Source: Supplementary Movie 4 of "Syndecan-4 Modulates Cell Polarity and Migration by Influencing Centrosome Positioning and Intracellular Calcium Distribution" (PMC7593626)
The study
The authors stably silence syndecan-4, a transmembrane heparan sulfate proteoglycan, in cultured C2C12 mouse myoblasts with short hairpin RNAs, and compare these cells with non-transfected and scrambled-sequence controls during migration into a cell-free zone.

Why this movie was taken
It is one of four matching movies, one per cell line; this one shows the knockdown line shSDC4#2. Cells were grown in the two wells of a silicone insert that leaves a 500 µm gap, kept in serum-reduced medium for 24 h to suppress division, and filmed after the insert was removed. Nuclei are stained with Hoechst 33342 (white on black); cell bodies are not visible. Single panel, 20x objective, one image every 20 min for 8 h; one second of movie is 1 h of real time. An 8h label is printed at the end. No scale bar is visible.

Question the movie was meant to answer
How do the nuclei of these cells move relative to the cell-free gap over 8 h, how far and how fast?

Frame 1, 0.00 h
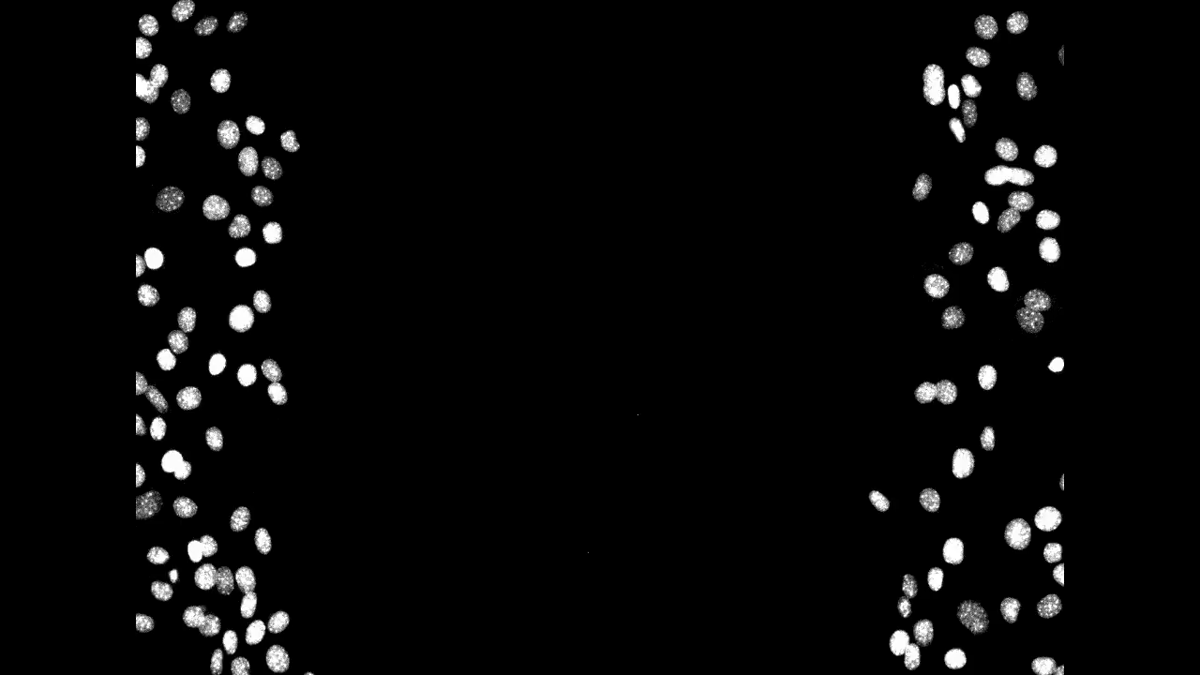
Two banks of C2C12 myoblasts, the mononucleated precursors that normally migrate, align and fuse into muscle fibres, face a cell-free strip left by the insert. Such cells advance by extending Rac1-driven protrusions, gripping the matrix through integrin adhesions and pulling the nucleus along by actomyosin and microtubule forces. Syndecan-4 works as an integrin co-receptor: in other cells its heparan sulfate chains bind matrix and growth factors, while its cytoplasmic tail engages PKCα and helps restrict Rac1 activity to the leading edge. This line has syndecan-4 silenced, so the movie tests how well myoblasts enter open space with little of it. Low serum should limit division, leaving migration as the main way to fill the gap.

At the start, invasion has not begun: the gap holds no nuclei, and both fronts are ragged, with one nucleus on the right bank lying ahead of its neighbours. Most nuclei are smooth ovals with bright speckles, the Hoechst-rich pericentromeric heterochromatin typical of mouse interphase cells; I see no clear mitotic figures. One small, compact body in the left bank may be a dying nucleus. Since cytoplasm is unstained, protrusions could already extend beyond the nuclei, whose positions report cell-body translocation rather than the true leading edge.

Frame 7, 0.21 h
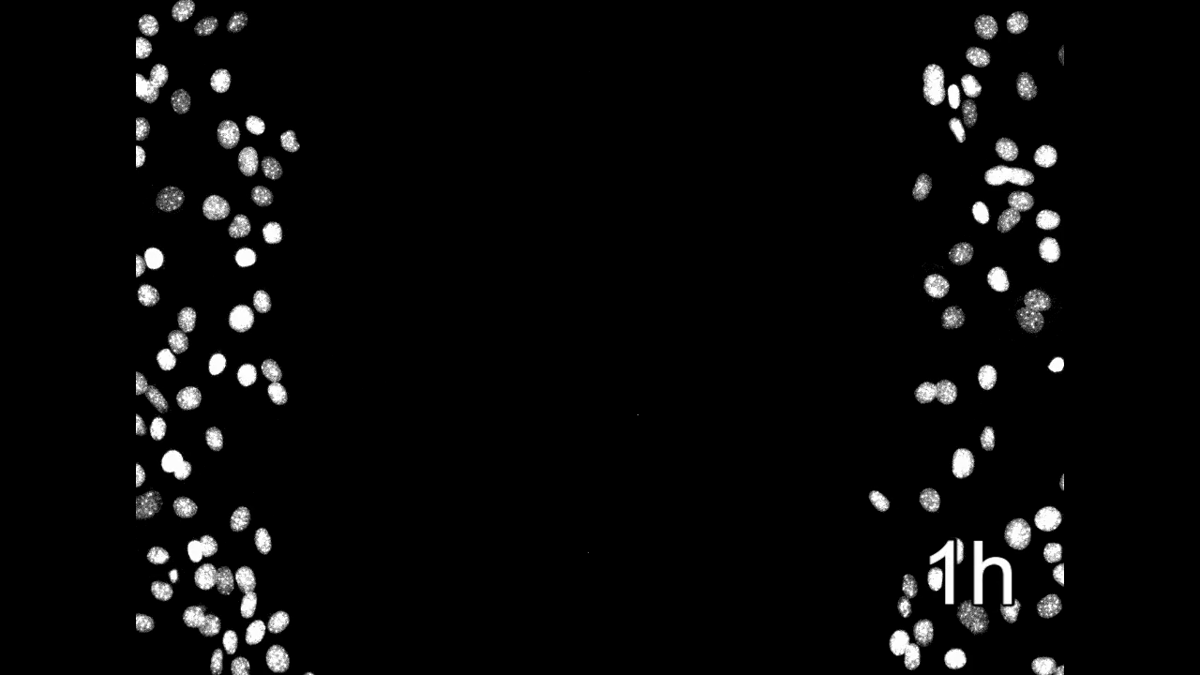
The myoblasts show no measurable migration here. Every nucleus on both banks, including the one ahead of its neighbours on the right, keeps its position, outline and heterochromatin speckle pattern, and the gap stays free of nuclei. Living nuclei would normally jitter or rotate a little between exposures 20 min apart, so this exact match means the same first exposure is probably still being shown. The printed 1h fades in over it and more likely marks the first hour of filming than an hour already elapsed.

The stillness therefore cannot be read as a motility defect from syndecan-4 silencing, or as a lag while cells polarise toward the open space. Cells released from contact on one side may already be extending protrusions, but unstained cytoplasm would hide them. These positions remain the baseline for judging later nuclear displacement.

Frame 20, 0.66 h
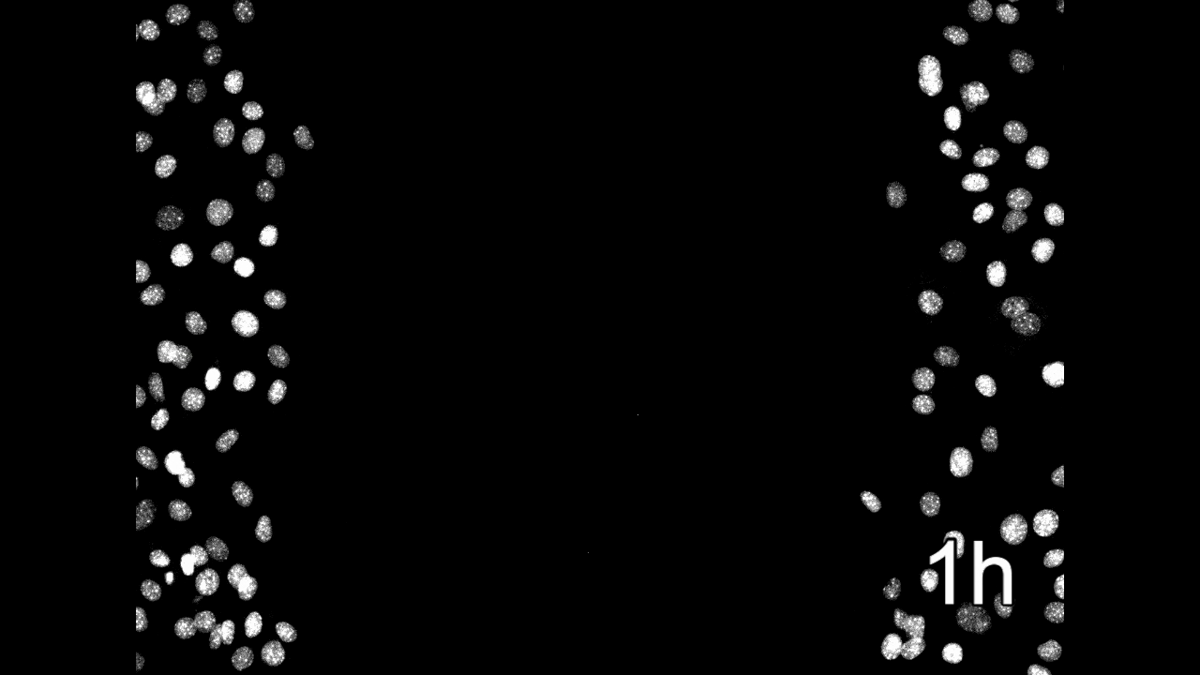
Myoblasts on both banks are now moving their nuclei, but mostly shuffling and loosening rather than advancing as a sheet. This supports the earlier reading that the stillness was a held first exposure. The clearest advance is by a front nucleus in the upper right bank, which moves about one nuclear length into the gap, mostly in the latter part of the interval. The right bank's most advanced nucleus and the left bank's foremost one gain only about a third to half a length.

Behind them, two overlapping nuclei separate, and a touching pair at the front swings from pointing into the gap to lying along it, then parts. Elsewhere one nucleus slides over another, which is not evidence of fusion. Cells are probably crawling past each other through weak, transient contacts, with release on one side only biasing their direction. The slight overall dimming is probably Hoechst bleaching rather than chromatin change. I see no division, and this movie alone cannot assign the uneven advance to syndecan-4 loss.

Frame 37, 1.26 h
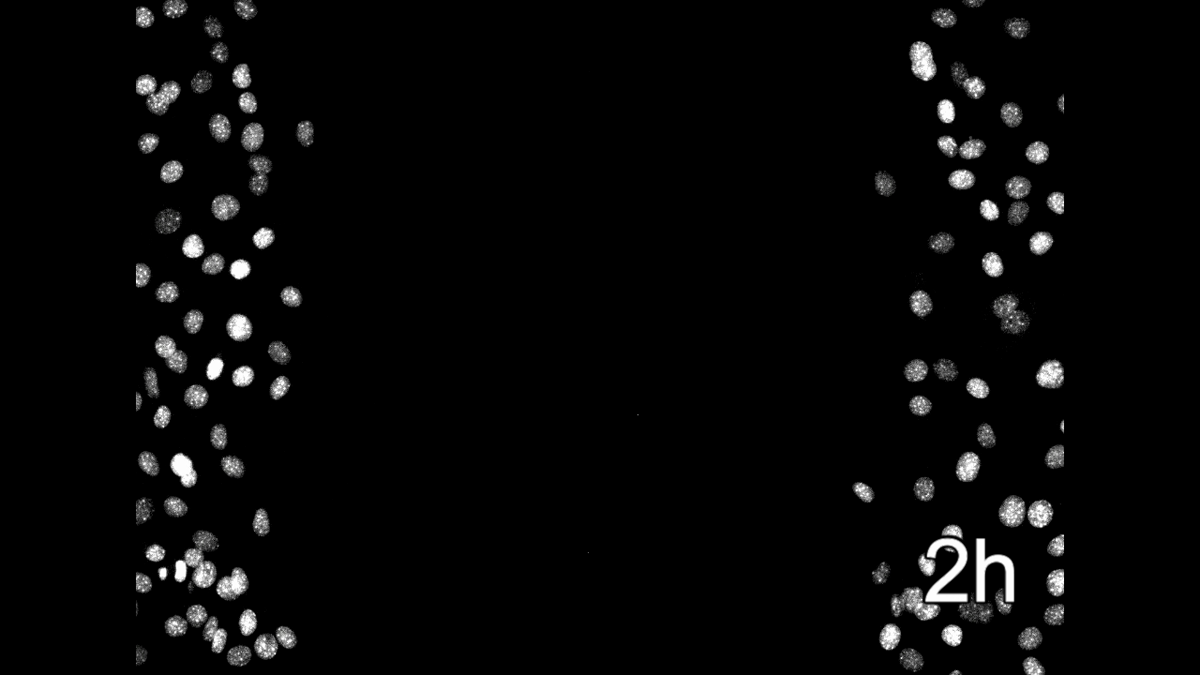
The myoblasts remain motile one by one, but this step brings little real convergence of the two banks. All displacement comes as a single step between held exposures, so it probably represents about 20 min of crawling. Both leading nuclei of the right bank appear to advance by a quarter to nearly half a nuclear length, and several behind them also shift gapward. The compact left-bank body moves the same way, away from the gap on its own side, by about a quarter of a length, and nuclei in both banks share this shift and one along the gap. Stage drift therefore probably accounts for much of the right bank's gain and for the apparent retreat of two nuclei behind the left front.

Movement beyond that shared shift is individual. One left mid-front nucleus advances by about two thirds of a length against it, while the foremost one barely moves. A lower left nucleus travels nearly one length, mainly along the front. The parted right-front pair separates further, and an overlapped nucleus higher up slides into view. Such mixed directions would arise if each cell's protrusions and adhesions turn over independently. The compact body persists without clear fragmentation, and I see no division. Attributing this scatter to syndecan-4 loss needs the control movies.

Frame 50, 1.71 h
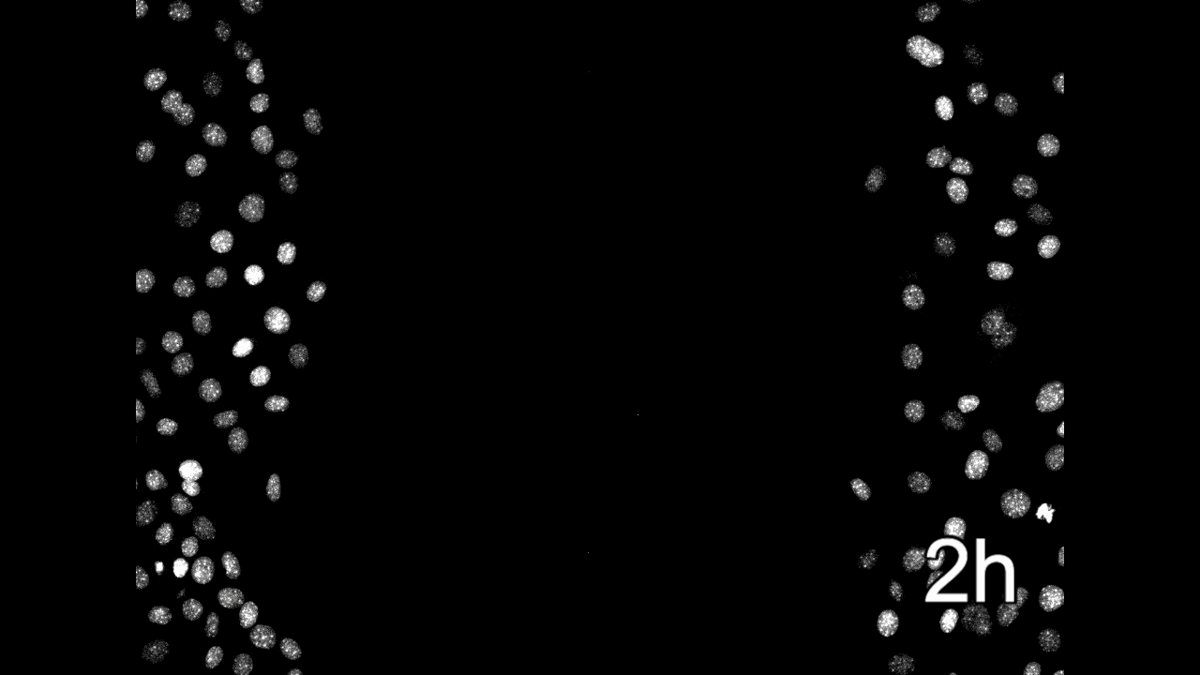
The left-bank myoblasts now take the lead, and their migration is more coherent than in the last step. Many nuclei at and just behind the front move toward the gap over what are probably two exposures: a touching mid-front pair advances by about one length while separating, and a large nucleus behind the front gains about one and a half. The right bank's leaders gain half a length or less, and several nuclei behind them back away. Lateral stage drift cannot explain this, because the compact left-bank body barely shifts. Stronger Rac1-driven protrusion and adhesion turnover could underlie the left-bank surge, but individuality persists: one front nucleus turns toward the gap without advancing, and another slides mainly along it.

Deep in the right bank, a large speckled nucleus becomes a compact, intensely stained, irregular mass late in the interval. This is probably mitotic condensation escaping the low-serum block, though apoptotic pyknosis is possible; paired daughter masses would settle it.

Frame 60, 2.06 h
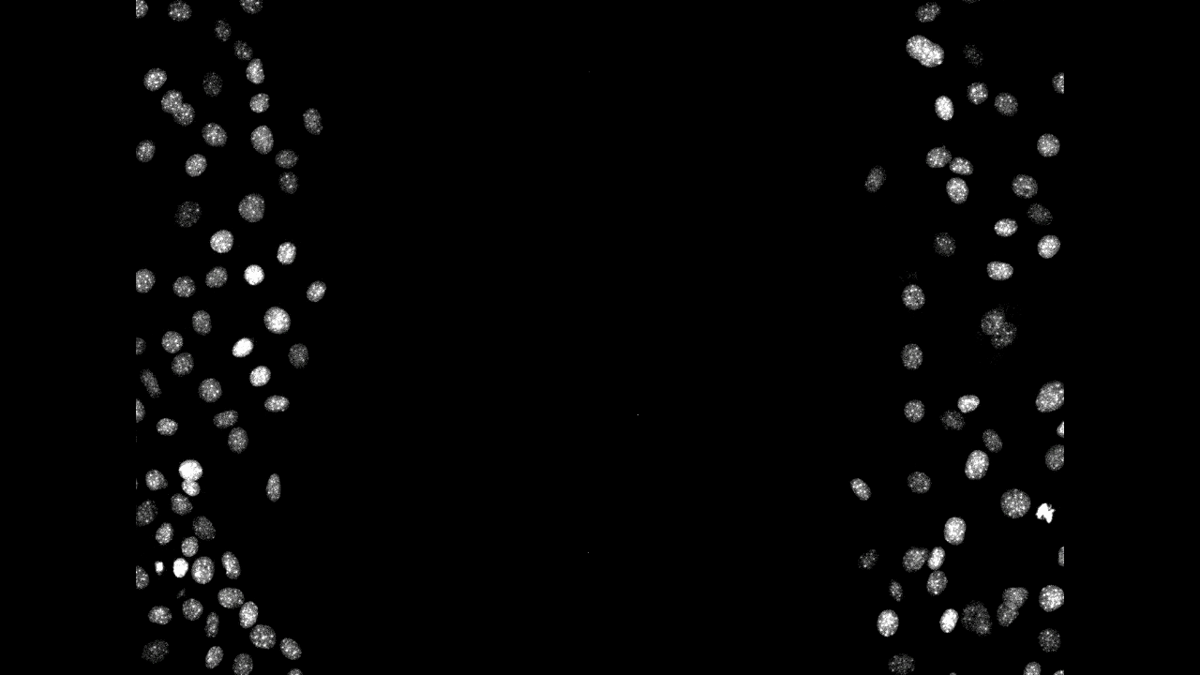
The myoblasts show no measurable migration here: nuclei on both banks, including the leaders and the touching pairs, keep their positions, outlines and heterochromatin speckles. Live nuclei would be expected to jitter or rotate over about 20 min, so this is most likely one exposure held while the 2h label fades, not a pause in crawling or an effect of syndecan-4 loss.

The compact, ragged chromatin mass deep in the right bank is equally unchanged. The hold therefore cannot show whether the cell is arrested, progressing through mitosis or dying, and no paired daughter masses are visible yet. The nuclei uncovered as the label clears are smooth, speckled interphase ovals, some touching or overlapping, so they add no further division candidates. Around two hours in, both banks have only loosened at their edges, and most of the gap still lacks nuclei, although unstained protrusions may reach further.

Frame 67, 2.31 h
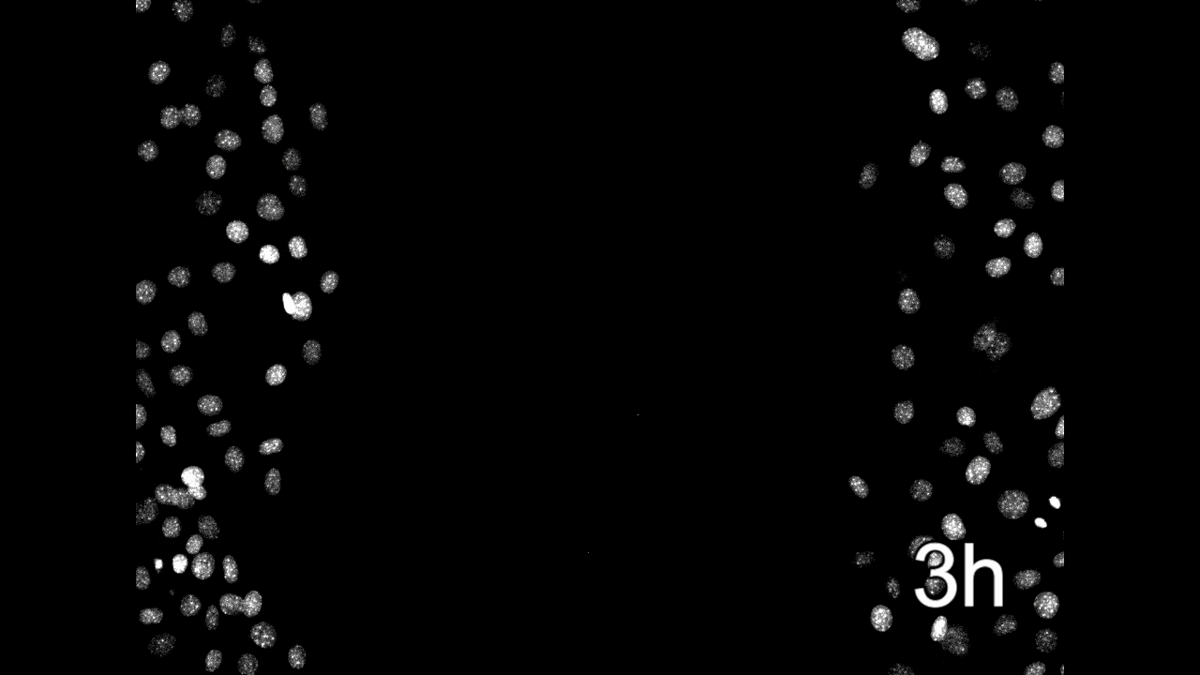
The dense chromatin deep in the right bank has split into two small, smooth, intensely stained bodies about one nuclear length apart. This confirms mitosis rather than pyknosis: cohesin has presumably been cleaved and the spindle has pulled the sister chromatids apart. The daughters remain condensed, consistent with late anaphase or telophase, though cytokinesis is invisible. Serum reduction therefore did not stop every cycle, and this cell could still divide with syndecan-4 silenced.

Migration comes as one step, probably a single exposure. Several left-front myoblasts advance about half a nuclear length, and a large one just behind them gains about one. Against it now lies an intensely stained, elongated nucleus, either a neighbour that crawled over two lengths or newly condensed chromatin. Another cell slides more than one length along the front.

The right bank's leaders gain only a third or less, while touching neighbours part behind them. Motility thus stays individual, with gapward bias stronger on the left.

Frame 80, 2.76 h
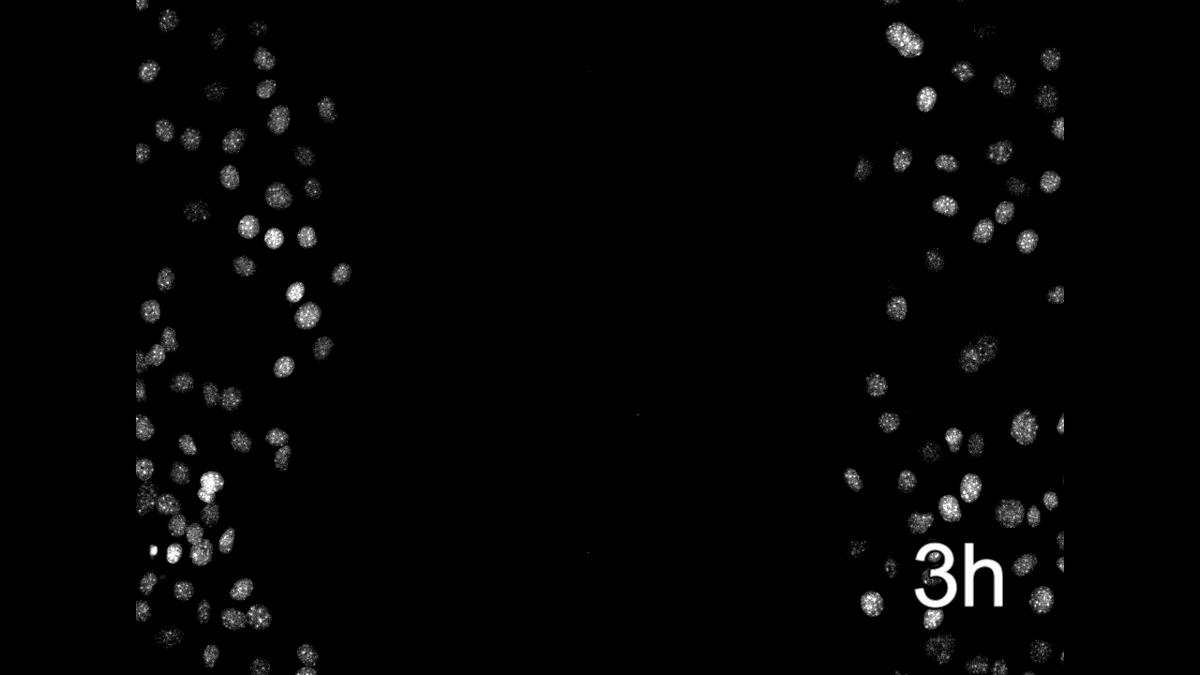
The mitotic cell deep in the right bank is now leaving division. Its two daughters have lost their intense staining and become small, speckled ovals, still about one nuclear length apart. This fits telophase chromatin decondensing as cyclin-dependent kinase activity falls and nuclear envelopes reform. They have hardly separated, so they have not yet contributed to migration. The intensely stained left-front nucleus stays a single body, parts from its large neighbour and shows speckles again, which argues against mitotic entry; it may have been a crawling neighbour or a recent daughter.

Both banks now converge on the gap, probably over two exposures, so lateral drift cannot explain it. Left-front myoblasts gain about half a nuclear length. The stronger left-bank bias noted earlier has weakened: several right-bank nuclei behind the leaders gain half to one length, while the leaders gain a third or less. Followers may be crawling into space freed by cells ahead. A shared shift along the gap is probably stage drift.

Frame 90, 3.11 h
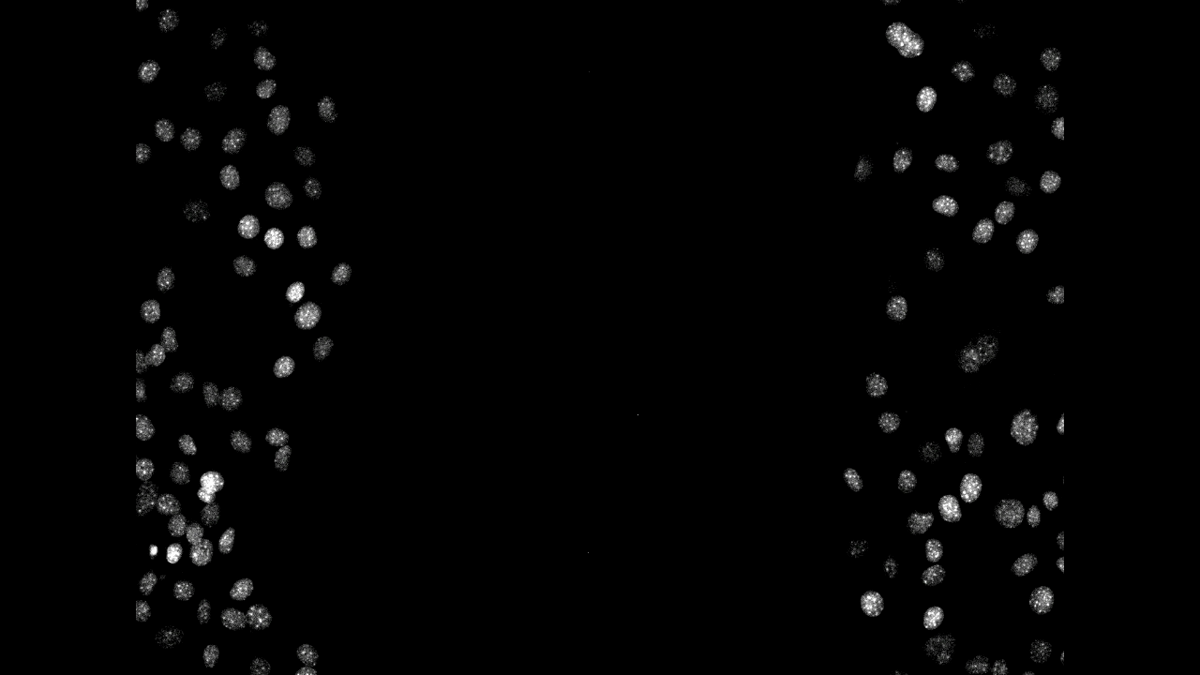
The myoblasts show no measurable migration here. Nuclei at both fronts and deeper in the banks keep their positions, outlines and heterochromatin speckles, as do the touching pairs. As around the earlier hour marks, this is most likely one exposure held while the 3h label fades, so it says nothing about pausing or about syndecan-4 loss.

The two post-mitotic daughters deep in the right bank also remain small, speckled ovals, which leaves open how fast they re-enter interphase, regrow and start to crawl. The nuclei uncovered beneath the label are separate, speckled ovals without condensed chromatin, so they add no division candidate.

About three hours in, both fronts have spread into loose, individually spaced nuclei, yet most of the gap still contains none. Cell-body translocation has therefore covered only a small part of the open space, although unstained protrusions may reach further.

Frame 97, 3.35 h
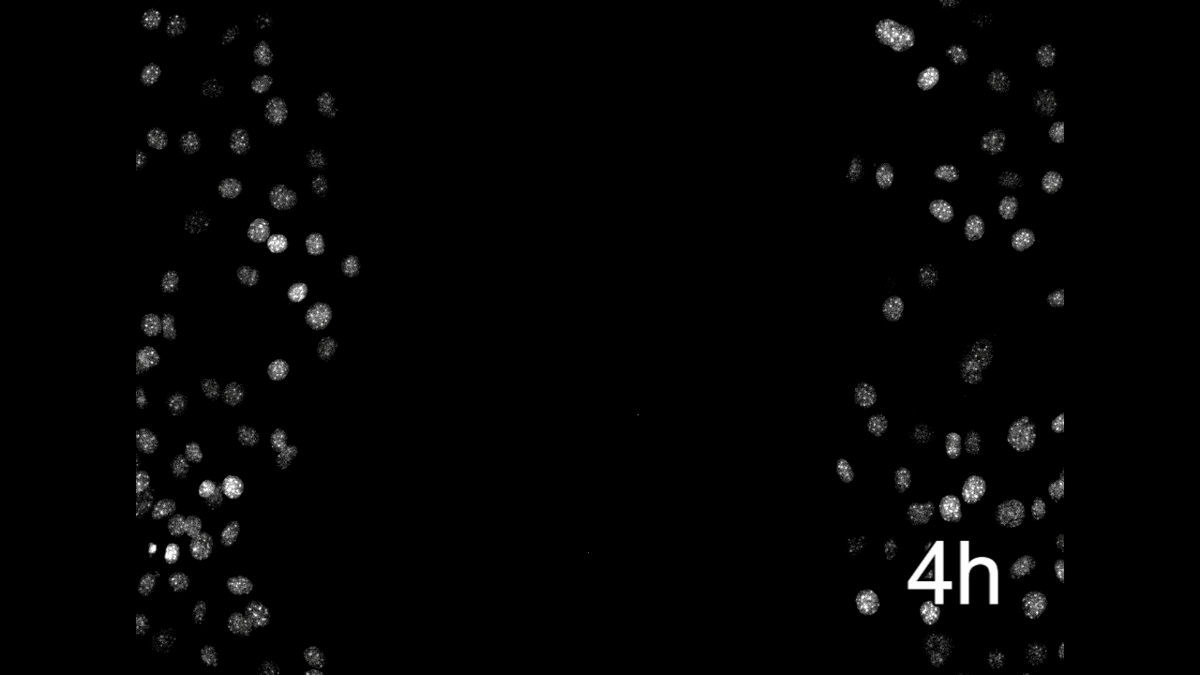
The myoblasts resume crawling in one step, probably one 20-min exposure, and both banks now advance about equally. On the right, the foremost nucleus gains about a third of a length, a pair just behind it about half, and an upper-front cell nearly one length, moving diagonally. Several left-front nuclei gain a third to half. The compact left-bank body barely moves, so stage drift cannot explain this. Right-bank leaders are thus no longer the laggards, so the left lead looks like step-to-step variation in protrusion and adhesion rather than a lasting difference.

Individual steering persists: one bright upper-right nucleus travels a length along the front, while a left-front one retreats slightly. In the lower left, two overlapping nuclei part as one advances about a length; both are speckled and unequal in size, so these are probably neighbours crawling apart, not sisters. No new mitosis appears. The distance between the foremost nuclei of the two banks shrinks by only a few percent.

